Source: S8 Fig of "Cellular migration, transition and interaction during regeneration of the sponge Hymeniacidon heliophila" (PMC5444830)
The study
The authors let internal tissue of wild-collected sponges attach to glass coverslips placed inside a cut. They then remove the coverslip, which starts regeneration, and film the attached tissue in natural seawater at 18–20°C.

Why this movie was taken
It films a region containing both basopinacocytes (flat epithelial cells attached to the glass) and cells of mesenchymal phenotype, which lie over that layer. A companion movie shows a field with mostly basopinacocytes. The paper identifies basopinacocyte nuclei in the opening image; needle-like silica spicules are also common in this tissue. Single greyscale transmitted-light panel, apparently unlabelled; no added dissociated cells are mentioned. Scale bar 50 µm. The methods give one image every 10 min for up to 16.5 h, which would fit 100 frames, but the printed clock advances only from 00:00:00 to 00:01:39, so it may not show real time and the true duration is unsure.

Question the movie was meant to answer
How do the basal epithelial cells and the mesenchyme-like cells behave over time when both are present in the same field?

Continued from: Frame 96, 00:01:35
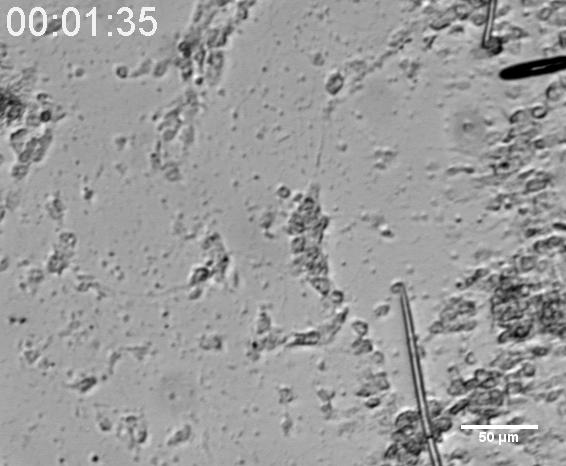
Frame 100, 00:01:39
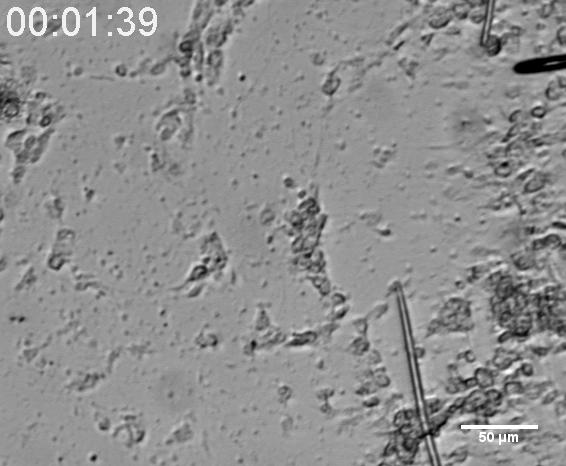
The mesenchyme-like cells end the movie still rewiring contacts, while the sheet beneath them can no longer be followed. The cluster beside the opening keeps its curved chain to the row below. In the last two images, cells between that chain and the spicule tip lengthen and nearly bridge the gap, so this link, lost earlier, is partly re-forming. In the neighbouring group, the dark cell grows a tapered process about 15 µm long, pointing away from its partners. This is probably a new attachment, with direction of travel still undecided.

Beside the shaft, the triangular group about 30 µm across keeps its shape and stays apart from the dense tissue, and other cells remain aligned obliquely across the shaft, suggesting lasting local adhesion. Meanwhile, a loose column farther out separates into smaller groups.

The dark rod slides about 10 µm outward along its axis, mostly in the first step, while the main spicule tip shifts only about 2 µm. Fixed bodies stay put and the opening stays sparse. They show that the glass did not move, not that the epithelium stayed: in the cleared areas only small specks and fine strands remain, and the spaced pale nuclei of the opening scene are no longer evident. The cells that now form clumps could include former basopinacocytes, but no conversion is demonstrated.

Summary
Attached sponge tissue reorganizes from a thin epithelium with few cells over it into clumps separated by bare surface. At clock 0, about 60 spaced pale discs, probably basopinacocyte nuclei, mark the epithelium beside dense tissue. By clock 11–16, mesenchyme-like cells cover it as a loose network with brief contacts, while the dense tissue loosens, contracts and opens. Over the same period the nuclei begin to shift, and by clock 22 their original pattern is almost gone. One gap refills by clock 22. Another forms by about clock 31, shifts its borders and stays sparse to the end.

From about clock 44, cells beside this opening form a column, which draws into a cluster by clock 56. The cluster lengthens by clock 73, then retracts. By clock 99, cells are gathered into compact groups and short chains, and the dense tissue is clumped. Adhesion and actomyosin contraction probably drive this coarsening. Outside organisms also pass through. The companion movie of mostly basopinacocytes has the same number of images and a clock advancing 10 min per image; at that rate this movie lasts about 16.5 h.

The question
The mesenchyme-like cells are answered clearly: they enter the surface, crawl intermittently, change shape and exchange contacts (clock 0–31), then increasingly cluster (clock 44–99).

The basopinacocytes are answered partly. Their probable nuclei stay nearly still at first (about 1 µm in the first step), but those still traceable have moved about 4 µm by clock 11 and 8 µm by clock 22, when only about one in eight can be followed; specks on the glass do not move. At least one disc stays within about 7 µm until clock 55, so attachment is uneven. The sheet is therefore not a fixed substrate. In the companion movie, a field of mostly basopinacocytes likewise ends as branched clumps with bare gaps, so the sheet itself can probably retract and contribute cells. Later work from this system describes a pinacocyte epithelial–mesenchymal transition induced by collective mesenchymal migration [PMC13582140]. Here cell borders are invisible and discs become hidden, so retraction, loss and conversion cannot be told apart.

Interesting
1. The main spicule advances, reverses and pivots, ending about 70 µm from its starting tip position. Cells may pull skeletal elements competitively. The motion is certain; the cause is not. Label actin and spicules, then inhibit myosin: movement should fall if contraction drives it.

2. The opening stays sparse from about clock 31 while cells gather beside it, and at clock 99 a fine strand still spans about 55 µm to a cell across it. Local adhesion or matrix tension may hold the edge. Confidence is moderate for persistence, low for tension. Cutting the strand with a laser and looking for recoil would test this.

3. The nuclei lose their places as mesenchyme-like cells arrive, before the late clumping. The crawling cells may pull the sheet or trigger its retraction. Confidence is high that the pattern is lost, low for the cause, because overlap and focus also hide discs. One disc becomes smaller and darker before a branched cell reaches it at about clock 56, which would fit a flat cell contracting. Nuclear and membrane dyes with focal stacks would separate these, and lineage labelling would test conversion. Viability staining should check whether late rounding and clumping reflect stress rather than regeneration.

